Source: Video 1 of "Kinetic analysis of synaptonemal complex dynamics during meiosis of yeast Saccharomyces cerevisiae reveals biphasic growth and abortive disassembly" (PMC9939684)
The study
The authors film the synaptonemal complex (SC), the protein structure that joins paired chromosomes lengthwise in meiosis, in Saccharomyces cerevisiae. They use a zip3Δ mutant, in which fewer chromosomes synapse, so that single SCs can be followed.

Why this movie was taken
To record how SC-marked chromosomes behave over short times in zip3Δ cells during pachytene. The only label is Zip1-GFP, an SC protein. The view is a single-panel 2D projection of a live nucleus. Colours probably follow the paper's overlay: yellow to green for Zip1-GFP on synapsed chromosomes, red for the overall nuclear Zip1-GFP signal, so they are not two different markers. The supplement states 200 ms intervals; Figure 2A states 5 s. Printed numbers appear to be frame counters (last one 237), not time. No scale bar is seen.

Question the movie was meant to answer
How do synapsed chromosomes in a zip3Δ nucleus behave over time, and does this resemble wild type?

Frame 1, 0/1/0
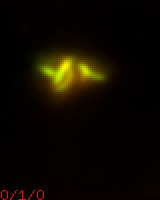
This nucleus belongs to a budding yeast cell in meiotic prophase, where homologous chromosomes are joined lengthwise by the synaptonemal complex (SC). Zip1 forms the complex's transverse filaments, bridging the two homologs' axes, so Zip1-GFP lines mark synapsed stretches, while unsynapsed chromatin stays unseen. Zip3, a SUMO ligase-like protein, normally promotes synapsis and crossover formation. Without it fewer chromosomes synapse, which leaves individual SCs sparse enough to follow.

Known from other work, yeast pachytene chromosomes are pulled by their telomeres: Ndj1, Mps3 and Csm4 link chromosome ends through the nuclear envelope to cytoplasmic actin cables, and the rest of the chromosome is dragged along. The movie tests whether the SCs in this mutant still move and bend in that way.

At the start, Zip1 has assembled into only a few discrete lines, consistent with limited synapsis. One group makes a sharp zigzag with a fainter arm curving beside it; this could be one folded SC or two or three that overlap in projection. A separate, gently bent SC lies alongside. The bends suggest flexible structures, perhaps under tension, but one frame cannot show force. The haze around the lines is probably unassembled nuclear Zip1 plus out-of-focus signal; neither the envelope nor the telomeres are labelled.

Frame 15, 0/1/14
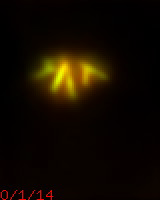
The SCs are moving relative to one another, most clearly in the central group. Its curved arm first lies against the brighter SC, the two nearly closing a loop. Late in the interval, over the last few frames, the arm straightens and its free end swings away, opening an inverted V while the upper junction barely shifts. A moving end with a nearly fixed junction fits a chromosome pulled by one telomere, probably through the actin linkage, though elastic recoil or rotation in depth could look similar. The SC on the far side keeps its outer arm almost in place, which argues against rotation of the whole nucleus.

The outermost arm of the zigzag reorients early and now looks separate from the bright SC, making a single folded SC less likely. The supposedly simple bent SC gains a second arm, more plausibly by turning into view than by new Zip1 assembly over so few frames.

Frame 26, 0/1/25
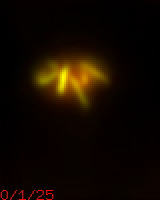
The central SC moves in steps rather than drifting. Its free end first swings back until the arm lies almost parallel to the bright SC, stays there for several frames, then sweeps outward within two or three frames, farther than before. Pause followed by a fast, directed swing fits intermittent pulling on a chromosome end, probably as its telomere attachment engages a moving actin cable; release of stored bending could also contribute.

By the end, the arm's upper part also pulls clear of the bright SC. This weakens my earlier idea of a fixed junction: the two are probably separate SCs that overlapped or touched. The bright SC meanwhile steepens and looks shorter, more likely by tilting in depth than by losing Zip1.

The outermost SC swings toward the bright one's lower end and finally hooks, showing that it bends. The far SC keeps its outer arm while its inner arm blurs to a spot, consistent with turning out of view. Such independent motions again argue against whole-nucleus rotation.

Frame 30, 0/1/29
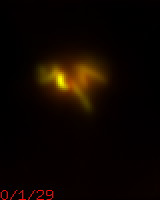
The central SC is now dragged along its length: over the first two frames its free end advances slightly and its inner end follows, leaving the bright SC's upper part, then the whole SC nearly stops. A trailing end following a leading one is what telomere pulling predicts, though the telomeres and actin are unlabelled, and drift in depth could contribute.

The bright SC turns the opposite way from its earlier lean, its lower end swinging toward the central SC. It shortens abruptly late in the interval while its signal rises relative to the haze and to every other SC. Zip1 summed along a rod turning toward the viewing axis would do this, so tilting fits better than Zip1 loss; bending could contribute. Its lower end finally approaches the central SC's inner end, bridged only by faint signal, probably overlapping haze.

The outermost SC's inner end now meets the bright SC's upper end, so my view that they are separate is less secure: one folded SC or a contact are both possible. The far SC's inner spot briefly becomes a limb, supporting turning in depth, then blurs again.

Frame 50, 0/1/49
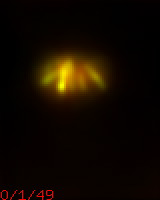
The central SC now goes through a pull, a reversal and a withdrawal. Its inner end first swings away from the bright SC toward the far SC's inner limb, opening a clear gap. It then swings back, and the whole SC moves alongside the bright one. Over the last several frames its protruding end retreats quickly until it can no longer be resolved. It probably now lies over the bright SC, whose upper part looks longer and thicker, or has tilted in depth; Zip1 disassembly is less likely this fast. Reversal suggests changing telomere pulls, or recoil once a pull on the protruding end is released.

The gap shows that the faint bridge I noted was not a lasting connection. The bright SC's lower end hooks toward the central SC before the gap opens, then straightens. Its regained length supports tilting or bending as the cause of the earlier shortening. The far SC's outer arm arches, then straightens, so it too is flexible.

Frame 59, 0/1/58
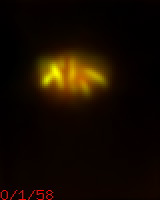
The bright and central SCs come apart, which shows that the central SC had been hidden by overlap rather than dismantled. A fainter line first emerges beside the bright SC's upper part, then, after a slow start, the bright SC's upper end swings quickly toward the outermost SC while its lower end moves little. A clear gap opens, and the arrangement then largely holds. A brief swing about one end followed by a pause again fits intermittent telomere pulling, though a tilt in depth could contribute: the bright SC's strongest signal shifts from its lower to its upper end, probably a focus change rather than Zip1 redistribution.

I earlier used the bright SC's regained length as evidence for tilting or bending, but overlap with the central SC probably explains at least part of it.

The bright and outermost SCs now form a persistent inverted V, keeping both one folded SC and a contact possible. At about the time of the swing, the far SC's inner limb reappears and its outer arm flattens, so some shared nuclear motion is possible.

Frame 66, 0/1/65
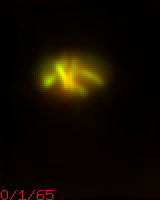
The inner ends of several SCs converge near the nuclear middle. After a near-still start, the bright SC's lower end swings to the central SC's lower end within about three frames, making a V, and the arrangement then mostly holds. Pause, quick swing and pause again fit intermittent telomere pulling. The ends may be meeting at the envelope, but they could equally lie at different depths and only overlap in projection. The strong signal at their junction is probably summed signal rather than new Zip1 assembly.

The bright SC also parts from the outermost SC, which contracts to a short, stout body, probably by tilting. The gap favours separate SCs that had touched or overlapped, though an unlabelled chromatin link remains possible.

The far SC's inner limb pivots until it lies nearly parallel to the outer arm and points into the new junction. I had treated these as two arms of one SC; the limb is now more likely a separate SC. The outer arm keeps its angle, so these rearrangements are not simple whole-nucleus rotation.

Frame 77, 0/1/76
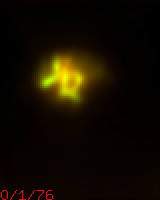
The far SC's outer arm, which had held its place through much of the movie, is now drawn quickly toward the nuclear middle. Within about four frames it shortens, steepens and meets the neighbouring inner limb, closing a ring that persists while its outline slowly changes. Diffuse Zip1 signal remains where the arm had been, so this chromosome probably moved inside the nucleus rather than being carried with it. A fast displacement followed by slower adjustment fits a telomere pull or recoil after one is released; tilting probably adds to the shortening. The ring could be one curved SC, but more likely separate SCs overlapping in projection.

Over the second half, the outermost SC lengthens again, supporting tilting rather than Zip1 loss as the cause of its earlier contraction. It now meets the bright SC below its upper end, whereas before it met that end; this shift favours two SCs over one folded one. The central SC's stronger signal probably reflects refocusing and overlap.

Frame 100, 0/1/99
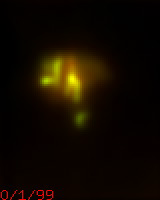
A chromosome segment is now drawn out beyond the main Zip1 haze. The ring's lower tail first extends as a faint streak, slowly; over the last several frames the tail condenses to a spot, then a separate spot lies well beyond the rest. The ring narrows and opens to an inverted V as its lower curve disappears, so the spot is probably that segment. Slow extension followed by a fast jump fits strong telomere pulling through actin. In other yeast studies, pulled chromosomes leave the main mass and can deform the nuclear envelope; the leading faint signal may be such a protrusion, but the envelope is unlabelled. The gap may hold unsynapsed chromatin or SC out of focus, so breakage need not be invoked.

Meanwhile, a gap opens between the ring and the outermost SC, which keeps the limb I had assigned to the bright SC's upper part. Contrary to my last note, this L may be one bent SC.

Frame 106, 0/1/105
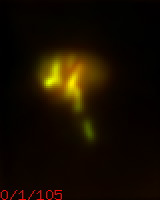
The pull on the outlying segment continues, now as a steady advance rather than a jump. The segment moves farther from the main Zip1 haze and stretches from a round spot into a short rod pointing roughly along its path, as expected if its leading end is being drawn outward, though turning into the focal plane could add to its length. The tail of the inverted V lengthens in the same direction, so the gap stays about the same size. This coordinated movement strengthens the idea that the two are linked, either as parts of one chromosome joined by unsynapsed chromatin or as neighbours in one protrusion. The haze stays in place, so the whole nucleus is not being carried along.

Behind the tail, the bright junction slants and gains a faint extension on its opposite side, while the V's other leg shortens and merges into it; this may be SC realigning along the pull, or overlap changing. The outermost L-shaped SC stays behind, its corner opening slightly as one arm swings, so the strong pull remains local.

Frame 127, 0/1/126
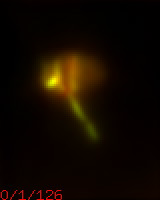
The pull on the outlying segment eases and then returns. The segment first creeps slightly outward, then retreats toward the tail and swings crosswise, closing most of the gap. It stays folded as an elbow for several frames, draws closer still, shrinks to a spot, and finally swings back into line as one straight rod. Its tip reaches about as far out as at the start, but displaced sideways. Folding fits slack in a flexible chromosome, and straightening fits renewed tension, probably from its telomere attachment, although rotation in depth could contribute; the spot was probably an end-on view.

The nearly continuous elbow and rod strengthen the case for one chromosome, making my earlier gap more likely a bend out of focus or a weakly labelled stretch than a break.

Inside the haze, the upper limb lengthens and leans outward, then swings back upright as the rod straightens. The limb, the outermost SC's upright arm and the haze all look dimmer late, but the limb and arm keep their contrast with the haze. This points to brightness being scaled to the strongest SC in each frame, not to Zip1 loss or SC drawn into the rod. Only the bright junction weakens relative to the haze, as expected if the overlapping SCs there have moved apart. The outermost SC stays behind.

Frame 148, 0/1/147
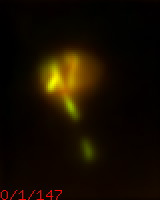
The outlying segment is pulled outward again, and the rod seen in the last note comes apart into two labelled pieces. Over the first few frames the outer piece turns quickly through roughly 30 degrees, from its earlier slant to nearly upright, and advances by about half its own length. It then slows, and the inner piece turns more gradually until the two nearly line up. An outer part that moves first and an inner part that follows fit a force applied at the far end, probably through its telomere and actin, and passed along a flexible link.

Late on, the gap more than doubles as the outer piece creeps outward and the inner piece's tip draws back toward the haze. I had favoured a bend out of focus, but this widening at about the same site better fits a stretched, unsynapsed or Zip1-poor link. Two separate SCs remain possible, and breakage is not shown.

The outermost SC stays behind, but its upright arm strengthens modestly against the haze, hooks, then straightens, probably by turning toward the focal plane. The haze barely moves, so the strong pull is still local.

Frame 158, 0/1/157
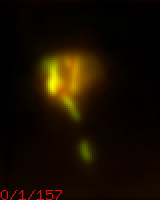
The outlying segment makes one quick outward excursion and comes back, as an elastically held chromosome would. After slipping slightly inward, the outer piece jumps outward by about half its own length within two to three frames, turning to point along its path, holds briefly, then retreats almost to where it began. The inner piece's tip hardly advances, so the gap widens by about two thirds and then narrows only part of the way. A flexible Zip1-poor chromatin link that is pulled and partly relaxed would do this, and the return argues against breakage, though the link itself is unseen. As the outer piece shifts sideways, the inner piece leans the same way, then swings back with it, further evidence that the two are coupled. A brief telomere pull is the likely cause; tilting in depth or motion of a shared nuclear protrusion could contribute.

The outermost SC bends briefly into a chevron, then straightens during the jump and keeps that posture, with a faint limb now at its far end. The shared timing may reflect one actin event reaching both, or coincidence, since the haze stays nearly still.

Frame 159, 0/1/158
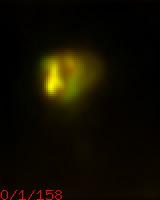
The outlying chromosome probably has not moved: the nucleus as a whole seems to have slipped from the sampled focal planes for this frame. Within a single frame step, the outer piece drops to a barely detectable trace at its old position, the inner piece disappears from outside the haze, and the upper limb loses its outline, leaving a broad, soft-edged patch near where the inner piece had emerged. At the same moment one component of the nuclear Zip1 haze weakens by about a fifth, even far from these SCs, and the faint background outside the nucleus changes too. A telomere release or collapsing protrusion would not alter regions so far away.

In other work, a telomere released after an outward pull can recoil rapidly as the nucleus rounds up again [PMC8656277], so recoil must be considered, but the patch has no sharp line that could be a returned SC, and the trace has not shifted. Zip1 disassembly of both pieces in one step is much less likely still. The outermost SC stays sharp, perhaps because it lies at another depth. The two pieces vanishing together says nothing about coupling, since blur would take both.

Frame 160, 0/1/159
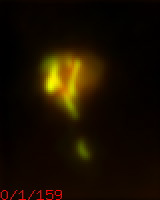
The stretched chromosome is still drawn out beyond the main mass, which confirms that the loss of both pieces was only a lapse of focus. Within one frame step, the outer piece returns as a short rod of the same length and nearly the same slant, within a small fraction of its length of where it lay before. The inner piece again runs out of the haze toward it, across a gap of unchanged size. A released, spring-like chromosome would be unlikely to regain its position so exactly, and the reappearance excludes Zip1 disassembly.

The upper limb inside the haze comes back sharper than before and runs into the inner piece's root, so it probably now lies nearer the focal plane.

The earlier coordinated swings remain the only evidence that the two outlying pieces are coupled. The persistent extension fits continued tension at the outer end, probably through its telomere, though a chromosome held in a nuclear protrusion could look the same.

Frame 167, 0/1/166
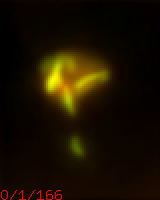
A second chromosome inside the nucleus is now on the move while the outlying one stays extended. The upper limb first leans outward slowly, with its lower end still at the junction. It then swings fast until it lies almost crosswise, its tip at the margin of the Zip1 haze, and slows. The tip leads and travels farthest, and the SC ends as a shallow arc, as expected if a telomere is being pulled along the envelope with the flexible SC following. Rotation in depth could contribute.

During the fast phase the lower end also leaves the inner piece and a gap opens, so this limb is more likely a separate SC that had overlapped the inner piece than a continuation of it.

The inner and outer pieces drift together slightly toward the outermost SC's side, keeping their gap, which again suggests coupling. The outermost SC barely moves, so this is not whole-nucleus rotation.

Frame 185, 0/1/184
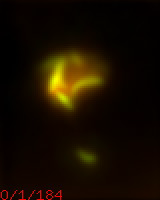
The outlying piece is being pulled again, but the force no longer draws the inner piece along with it. The outer piece first turns and creeps outward, then advances faster over the last few frames, ending nearly crosswise. The inner piece turns the same way as its root swings to the outermost SC's lower end, yet its tip retreats slightly, so the gap widens. A flexible, Zip1-poor link stretching between them could explain this, but such opposite motion makes my case for coupling less secure: they may be separate SCs, pulled by different telomeres. Tilting in depth could add to the inner piece's shortening.

The arc-shaped SC bends further early on as its tip drops back from the haze margin, and it stays curved while its inner end approaches the inner piece. Bending after the fast swing suggests the pull on its tip has eased or changed direction, compressing a flexible SC, though rotation would look similar. The outermost SC and haze shift little, so these movements remain local.

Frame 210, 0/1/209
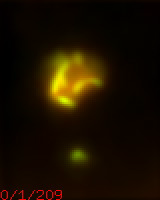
The outward pull on the outlying piece runs on for two or three more frames, taking the piece to its farthest point yet, and then stalls. The piece remains far from the main mass, so something still holds it there, perhaps its telomere attachment or a nuclear protrusion around it. It compacts from a crosswise rod to a brighter spot whose total signal is little changed, as expected if it turned end-on rather than lost Zip1. It then drifts slowly toward the outermost SC's side, opening into a short, stubby rod with the opposite slant, and nearly stops.

The inner piece holds its slant and lengthens slightly, then over the last several frames its tip swings up and draws back against the Zip1 haze, leaving a short, bright bar. This fits a released pull, with tilting adding to the shortening. The gap is widest just after the outer piece compacts and narrows slightly afterwards, so the two pieces no longer move in step. Separate SCs now look more likely than the single coupled chromosome I had favoured, although a long, slack chromatin link remains possible.

The arc-shaped SC bends more sharply, relaxes, then kinks again near its tip while remaining in place, consistent with small, changing forces on a flexible SC. Meanwhile, the faint limb at the outermost SC's upper end draws inward.

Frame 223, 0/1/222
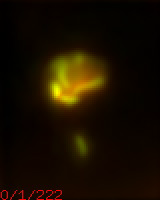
The outlying SC is now heading back toward the main mass, as expected if its outward pull has eased. It first unfolds from a spot into a slanted rod with little net movement, supporting my reading of the spot as an end-on view. Over the last few frames it retreats faster, its inner end leading, and swings to point roughly at the haze. Recoil of an unlabelled chromatin tether could do this, as could a pull on its inner telomere or a shrinking nuclear protrusion. The inner piece stays against the haze, so the tether need not run through it.

The arc-shaped SC's inner end meets the inner piece early, probably by overlap. Its tip dips, then rises late as the SC straightens, so it remains flexible and under changing force.

In the last two frames, the outermost SC resolves into a bright lower segment and a dimmer upper limb ending beside it. These are probably two overlapping SCs, which makes my single bent SC less likely, though a kink is possible.

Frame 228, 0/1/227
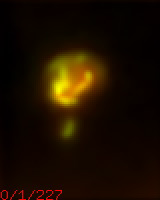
The outlying SC continues its return toward the main mass, as expected if the force holding it out has eased. It retreats steadily over most of the interval, roughly halving the gap, then slows in the last step. At first the rod lies along its path with its inner end leading, which fits a recoiling chromatin tether or a pull on that end. It then turns through upright to the opposite slant because its outer end swings farther sideways toward the outermost SC's side. Simple reeling-in from the inner end would not predict this, so the outer end is probably also pulled or shifted, perhaps within a shrinking nuclear protrusion; rotation in depth could contribute. No Zip1 bridge appears, so a tether remains a guess.

The arc-shaped SC's tip draws back from the haze margin, hooking upward abruptly midway and then holding the hook, so this flexible SC's end has probably changed load too. The outermost SC's two parts merge again, leaving one bent SC or two overlapping SCs unresolved.

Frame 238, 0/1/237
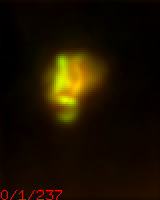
The outlying SC has come back to the edge of the main mass, so the pull that held it out has probably been released. It turns crosswise early and retreats steadily, then nearly stops over the last few frames. As it settles, a curved Zip1 limb appears between it and the inner piece's tip, making a continuous hook. This revives the single-chromosome view that I had come to doubt: a flexible SC folded back as tension fell, its bend previously unseen or out of focus. Two SCs overlapping end to end could look the same.

The arc-shaped SC's tip continues inward from the haze margin until the SC stands steeply beside the outermost one, and finally curls, consistent with an unloaded or redirected end.

The outermost SC's bright segment and dim limb become one long bar whose upper end straightens, probably by turning into focus; this favours one bent SC over two. In this nucleus, then, limited synapsis has not prevented SCs from moving independently and bending reversibly, though likeness to wild type needs a direct comparison.

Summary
In this zip3Δ nucleus, Zip1-GFP marks a few SCs. Known from other work, telomeres linked through Ndj1, Mps3, Mps2 and Csm4 to cytoplasmic actin pull pachytene chromosomes [PMC7536833]. The SCs behave as flexible rods under intermittent, local force, although telomeres, envelope and actin are unlabelled. Times are frame counters; 237 intervals span about 47 s at 200 ms, or 20 min at 5 s.

From 0 to 76, SCs pause, swing quickly, bend and change neighbours; by 76 the far SC has been drawn inward. From 76 to 99, a segment moves well outside the main Zip1 haze. By 126 it forms a nearly continuous rod, which then separates into two labelled pieces; the gap between them widens, and around 150–157 it widens further and narrows only partly. At 158 both pieces vanish for one frame and return in place, a lapse of focus rather than a recoil. From 159 to 166, another SC swings to the haze margin while the outer piece stays extended. The gap is widest near 189, more than half the haze's width. From 209 to 237, the outer piece returns and a curved Zip1 limb joins it to the inner piece. Zip1 lines persist throughout, with no clear disassembly.

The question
The movie answers the first half partly. Synapsed chromosomes in this zip3Δ nucleus move independently, in bursts and pauses, and bend reversibly. One is drawn far from the rest and returns. Frames 0 and 58 show the rearrangement, 99–126 the outward excursion, 147–157 the jump and partial return, 166 the separate swing, and 209–237 the return. The haze mostly stays in place, so whole-nucleus movement does not explain this.

The movie cannot settle likeness to wild type. The motions resemble the pauses, fast straight runs and recoils described for wild-type yeast telomeres [PMC8656277], but there is one nucleus, no control, no scale bar and an uncertain frame interval. Projection also leaves SC identities, depth and true lengths uncertain, and brightness appears rescaled in every frame, so dimming between frames does not report Zip1 loss.

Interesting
1. The outlying segment stays outside the haze from about 99 until its return by 237. It could occupy a nuclear-envelope protrusion held by sustained telomere pulling; long actin-driven protrusions, some with an orphan chromosome, are known in wild type [PMC8656277], and in another movie of this paper the nuclear signal bulges at an SC's ends. The excursion is clear; the protrusion is a guess. Label the envelope (Nup49) and a telomere protein (Rap1), then depolymerise actin or delete CSM4.

2. The gap between the two outlying pieces opens, varies, and is bridged by a curved limb only at 237. A compliant, Zip1-poor stretch within one chromosome could do this, perhaps reflecting incomplete synapsis in zip3Δ. Confidence is low: opposite motions around 184 favour two SCs. Label an axis protein such as Red1 and a single chromosome's locus, with fast 3D imaging.

3. The outermost SC often stays behind while others are pulled strongly. This may be ordinary: in wild type only one or two of about 32 telomeres are actively pulled at a time [PMC8656277]. Confidence is moderate for the difference and low for the cause, as its identity is sometimes uncertain. Track individual SCs and their telomeres in 3D with labelled actin, comparing many zip3Δ and wild-type nuclei.

